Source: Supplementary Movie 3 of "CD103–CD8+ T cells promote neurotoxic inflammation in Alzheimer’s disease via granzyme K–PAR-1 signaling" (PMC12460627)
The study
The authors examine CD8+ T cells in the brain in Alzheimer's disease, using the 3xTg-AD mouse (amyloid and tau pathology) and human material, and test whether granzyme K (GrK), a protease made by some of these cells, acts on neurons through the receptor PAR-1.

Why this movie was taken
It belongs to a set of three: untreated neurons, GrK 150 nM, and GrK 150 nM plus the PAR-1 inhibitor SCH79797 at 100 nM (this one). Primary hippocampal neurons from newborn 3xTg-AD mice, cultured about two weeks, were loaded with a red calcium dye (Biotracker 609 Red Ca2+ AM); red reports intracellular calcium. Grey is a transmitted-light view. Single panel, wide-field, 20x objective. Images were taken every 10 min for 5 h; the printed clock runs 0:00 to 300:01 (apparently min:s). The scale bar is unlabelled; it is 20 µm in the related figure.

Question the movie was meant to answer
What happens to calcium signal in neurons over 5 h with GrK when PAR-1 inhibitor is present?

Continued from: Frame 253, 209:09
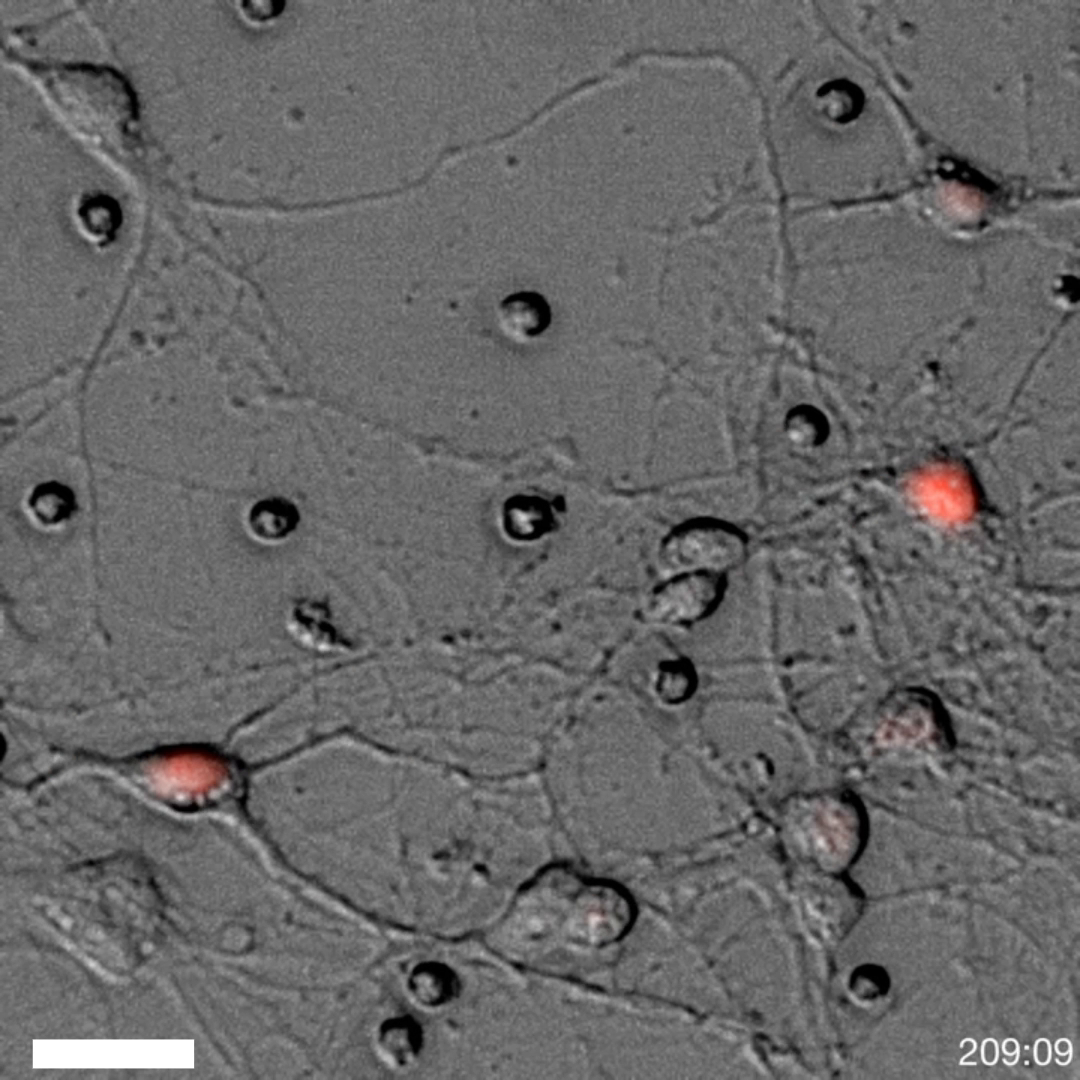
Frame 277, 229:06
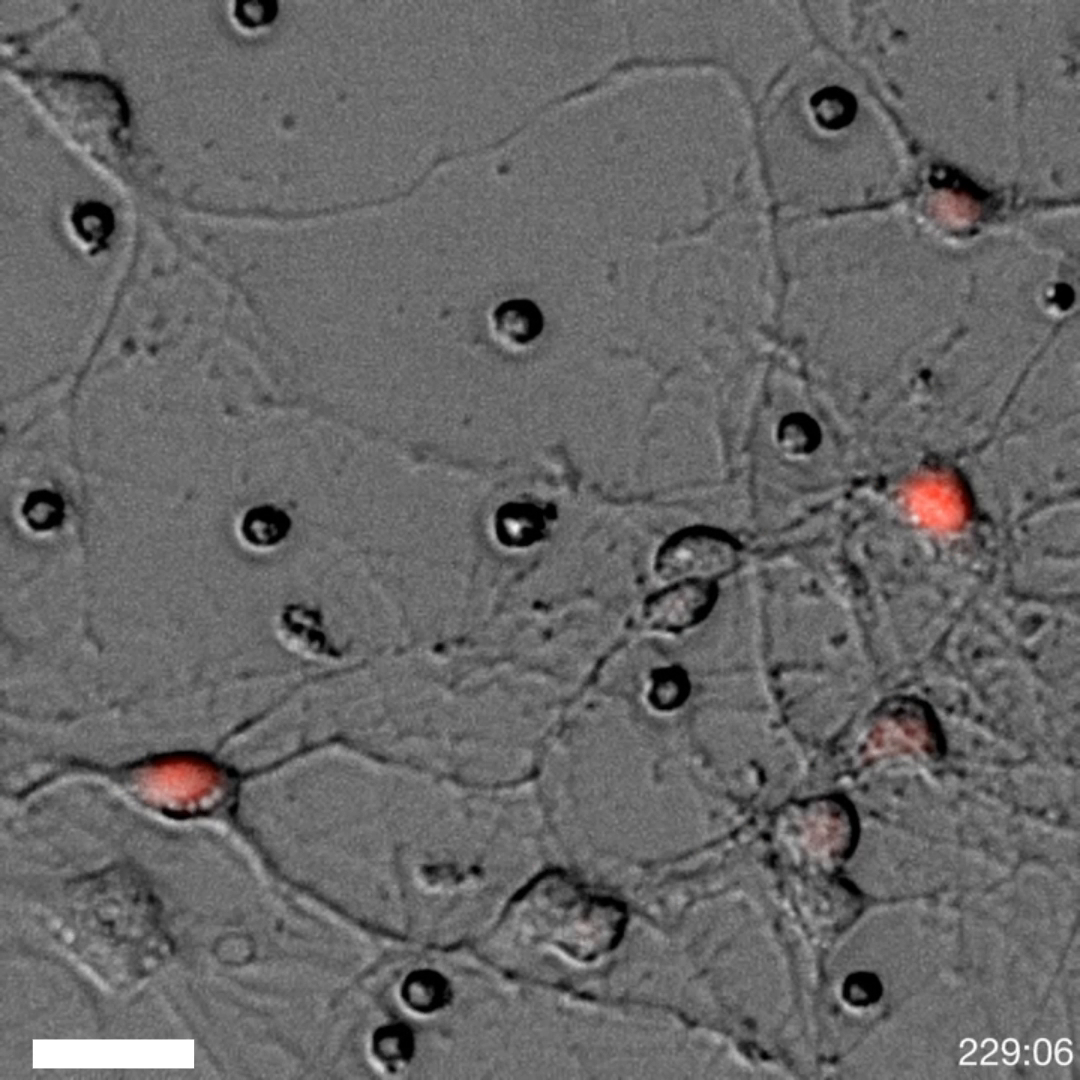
Calcium control slips further in the dark-edged raised cell above the rounded granular one. Its Biotracker signal rises at 210 minutes and again at 220, doubling overall and spreading across a wider part of the cell body. Calcium may now be rising in the cytosol as well as in organelles, as clearance falls behind, though the view refocuses at the later step and some of the gain could be optical. The earlier loaders climb too: the upper-edge neuron by nearly half, the spindle neuron by over a quarter with its processes continuous, and the raised neuron by about a tenth. The raised neuron also shows a faint, mottled signal in the tapering region below its bright patch, the first hint of calcium, or dye, reaching the base of a process.

The lower of the two central cell bodies gains a trace too weak to call. One of the large paired cells loses its smooth, round outline and becomes angular, blurring the cleft with its partner. Its specks weaken at that step, so renewed adhesion or cortical remodelling fits better than overload. The neurite below the central cells darkens with the refocus, so I would not read that as thickening.

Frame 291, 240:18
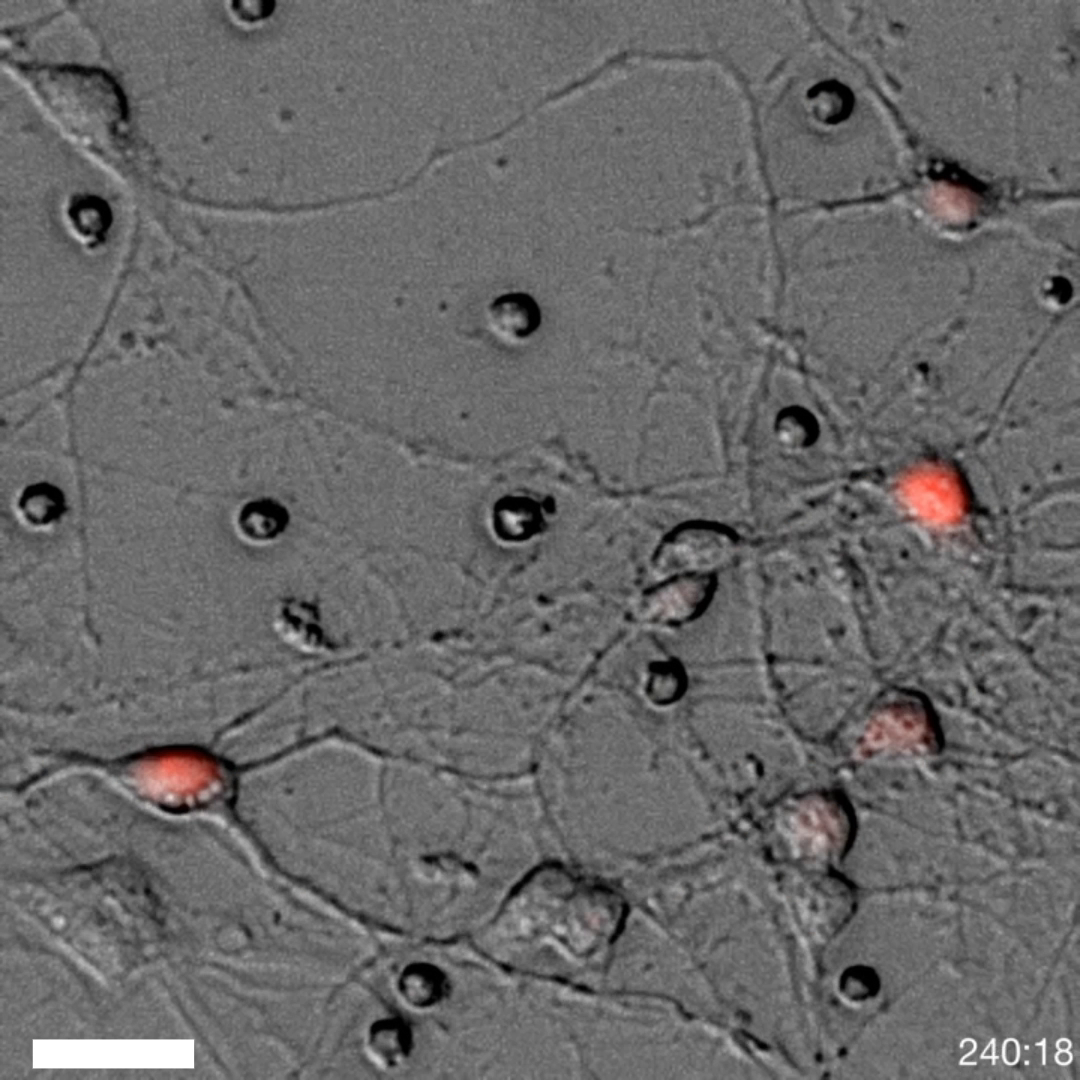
Calcium is probably beginning to load in the lower of the two central apposed cell bodies: the trace I could not call persists and strengthens severalfold at 240:18, while the upper one stays below visibility. The dark-edged raised cell keeps climbing, by about 40% over two acquisitions, with small dark spots inside the Biotracker signal. These may be vacuoles or organelles that exclude dye, so calcium elevation in the surrounding cytosol now fits better than storage in speckles alone. Faint signal also appears where this cell tapers toward the rounded granular one, so calcium or dye is reaching the base of a process. The granular cell's own signal spreads slightly but stays weak. The raised, spindle and upper-edge neurons change little, and the spindle neuron's processes remain continuous. Slow recruitment still fits incomplete protection, without identifying its cause.

The broad granular cell below the spindle neuron spreads into a longer, flatter form at 240:18, without visible calcium, probably through renewed adhesion. The cell at the cluster's base regains a smoother, rounder outline, though a slight refocus may contribute.

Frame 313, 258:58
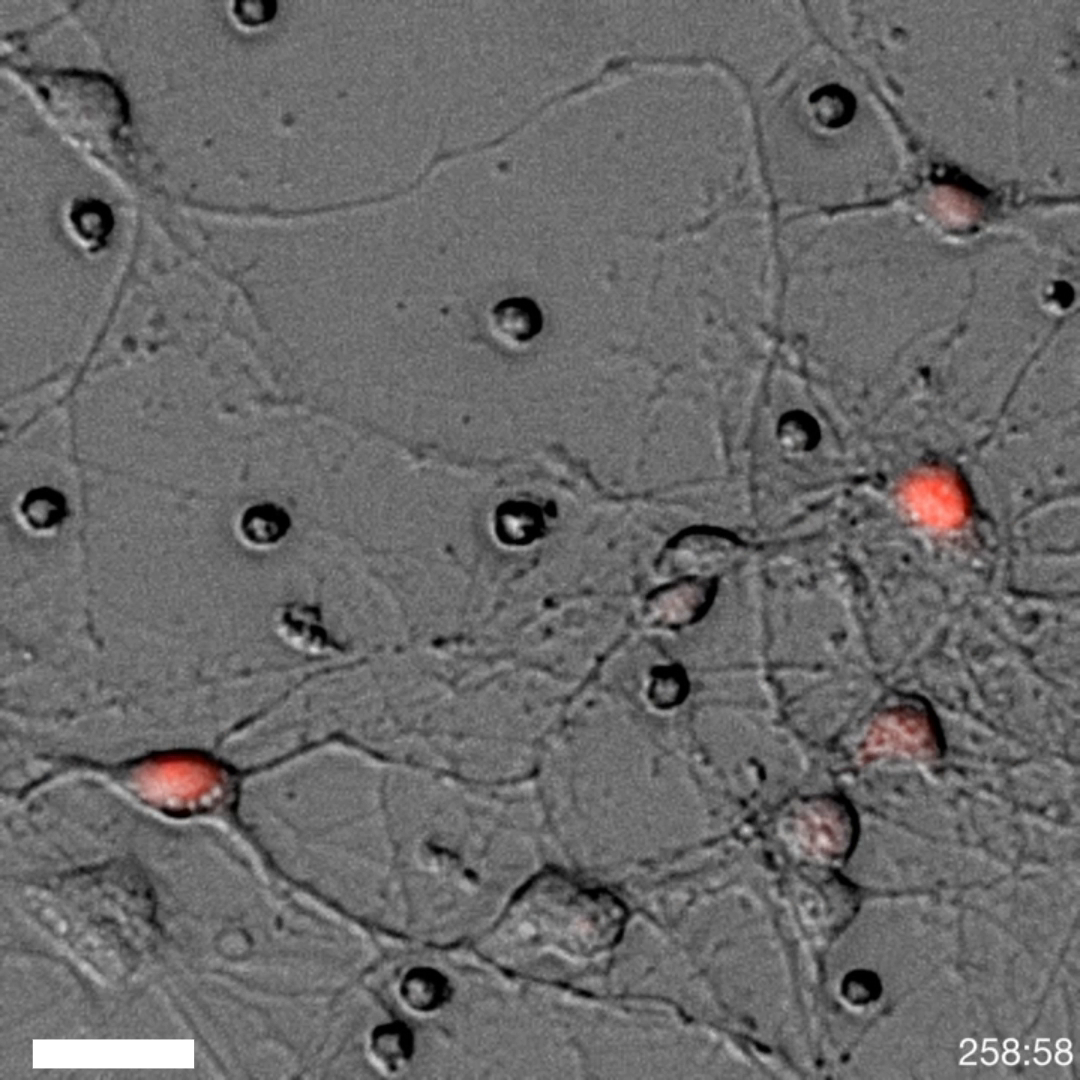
Calcium keeps creeping up in most recruited cells, with no clear new onset. The dark-edged raised cell gains about 14% at the one new acquisition, near 250 minutes, and the raised and spindle neurons a few percent, while the upper-edge neuron dips slightly. The lower central cell body strengthens again, so the probable onset I noted now looks real, though weak. The spindle neuron's processes remain continuous.

The dark-edged raised cell also reshapes: a pale, signal-poor rim opens beneath its upper edge while Biotracker stays in a flatter, angular core. A bleb or swollen, organelle-poor cortex could leave this rim, although a neighbouring cell's lamella lying against it is also possible. The signal is still mottled, so organelle loading remains possible alongside a cytosolic rise.

The rounded granular cell below regains a nearly complete, sharp outline with only a small calcium gain, so cortical contraction fits better than new overload. The broad granular cell below the spindle neuron becomes more compact again, showing that its last spreading was reversible.

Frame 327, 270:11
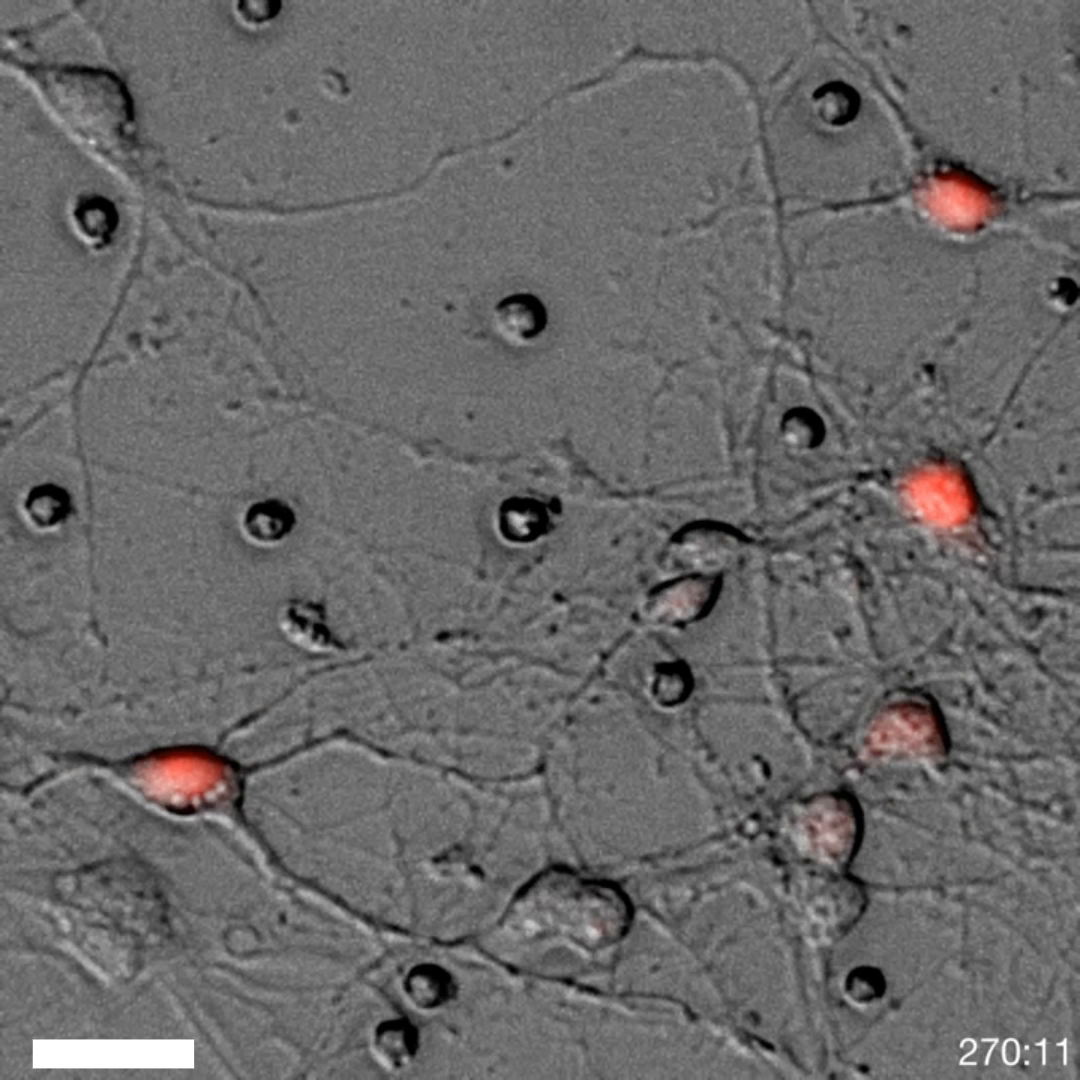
The upper-edge neuron is now losing calcium control quickly after about two hours of weak, slow loading. Its Biotracker signal rises more than twofold at 260:13 and again at 270:11, about sixfold in all, to match the spindle neuron. The raised and spindle neurons barely change at the second step, so refocusing cannot explain the jump. The signal-bearing area triples to about 64 µm², spreading from the middle of the cell body through most of it and under the dark, refracting cap along its upper edge. The cap and its small beads were there before and persist, so the surge comes without clear surface blebbing. Entry or store release has probably outrun the pumps, as calcium-induced release or failing mitochondria could cause. Its processes remain continuous without visible signal, so this is not yet visible neurite breakdown.

Protection looks increasingly incomplete, although the cause remains open. A few barely visible specks also appear on a short stretch of the vertical process beside the flat cell in the cluster, too weak to assign to a neuron or glial cell.

The pale rim in the dark-edged raised cell narrows at 270:11, favouring reversible cortical reshaping. The paired cells regain smoother lobes without clear new loading.

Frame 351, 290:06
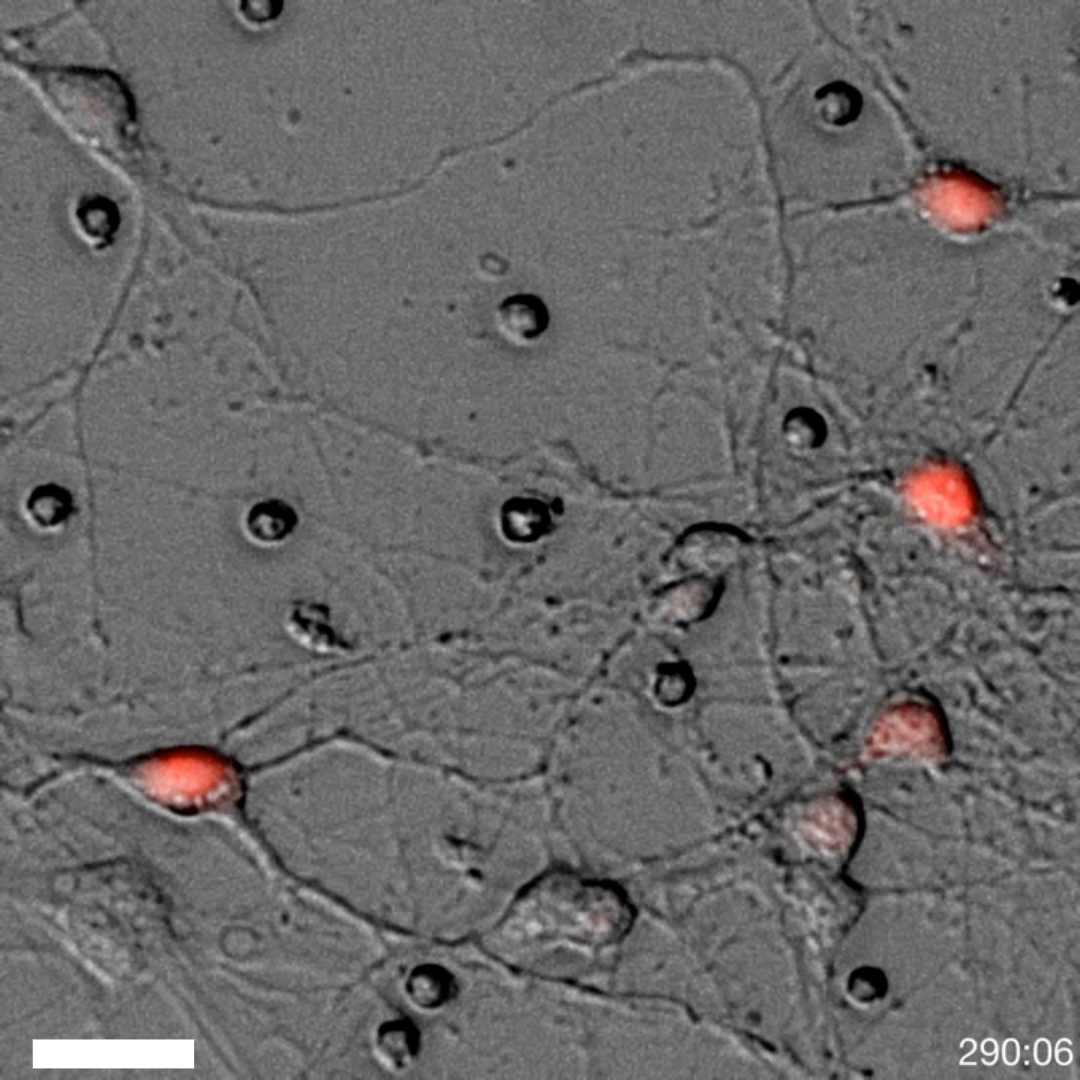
The upper-edge neuron's calcium surge peaks and then eases. Its Biotracker signal rises a further sixth or so at 280 minutes and drops about 13% at 290:06. The raised and spindle neurons still gain at that second step, so focus or fading dye is unlikely to explain the drop, and the cell is probably recovering part of its clearance. Its processes persist, without visible collapse.

The dark-edged raised cell gains about a fifth over the interval, and its signal becomes clearer in the short process pointing toward the rounded granular cell. The raised neuron's tapering region brightens too, so calcium, or dye-loaded organelles, now reaches the base of processes in two cells; longer neurites remain continuous and without visible signal. The lower central cell body loses more than half its weak signal at 290:06, so its loading can fall as well as rise. The previously silent neuron at the far end of the long arching neurite gains a trace at 280 minutes and a clearer, still very faint somatic tint at 290:06, a probable new onset. Recruitment remains slow and uneven.

The cell at the cluster's base becomes more angular by 290:06 without visible calcium, probably through altered cortical tension or adhesion, although a slight refocus contributes.

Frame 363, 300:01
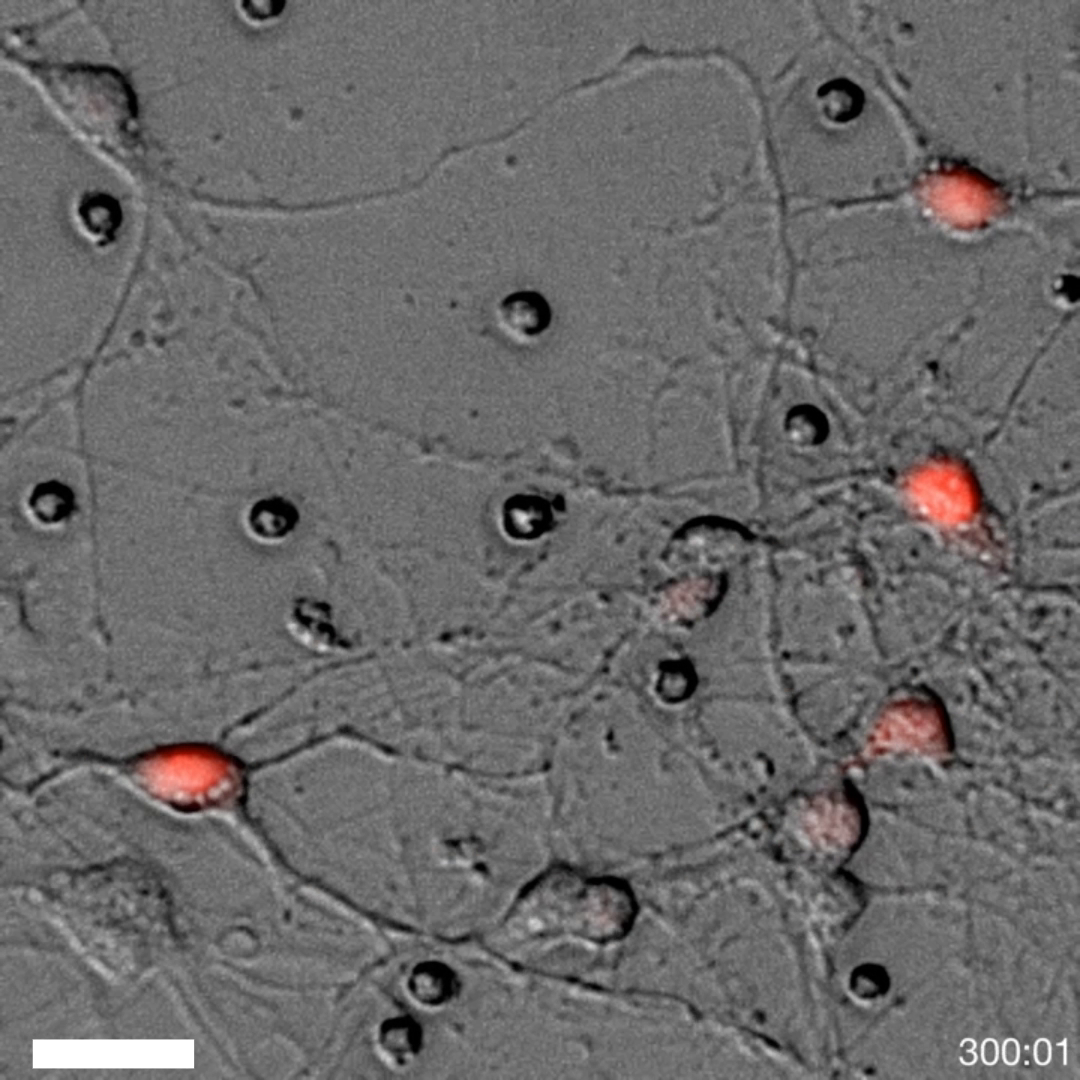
The neurons end the five hours with calcium control lost unevenly, cell by cell. The lower central cell body, which had dimmed, reloads at 300:01 beyond its earlier level: its Biotracker signal comes back as coarse speckles, which suggests calcium or dye in organelles, although a refocus at this step may sharpen them. The far neuron keeps its faint tint, making that onset more credible. The upper-edge neuron falls again, to about a fifth below its peak, so it continues a partial recovery. The raised and spindle neurons reach their highest levels yet by small steps; the raised neuron's brightest parts are at the display limit, so its rise may be understated. The dark-edged raised cell keeps signal in its short process without visible spread farther along it.

The base cell rounds up again and the paired lobes regain smooth outlines and a clear cleft, probably through reversible cortical tension, with some help from focus.

Three neurons are thus strongly loaded, the dark-edged cell moderately and several others weakly, yet the main neurites remain continuous: sustained somatic calcium has not brought visible network collapse. With SCH79797 present, calcium still rises, late and patchily. This field alone cannot show how much PAR-1 blockade spared, or whether the remainder reflects residual signalling, inhibitor toxicity, culture stress or slow dye accumulation.

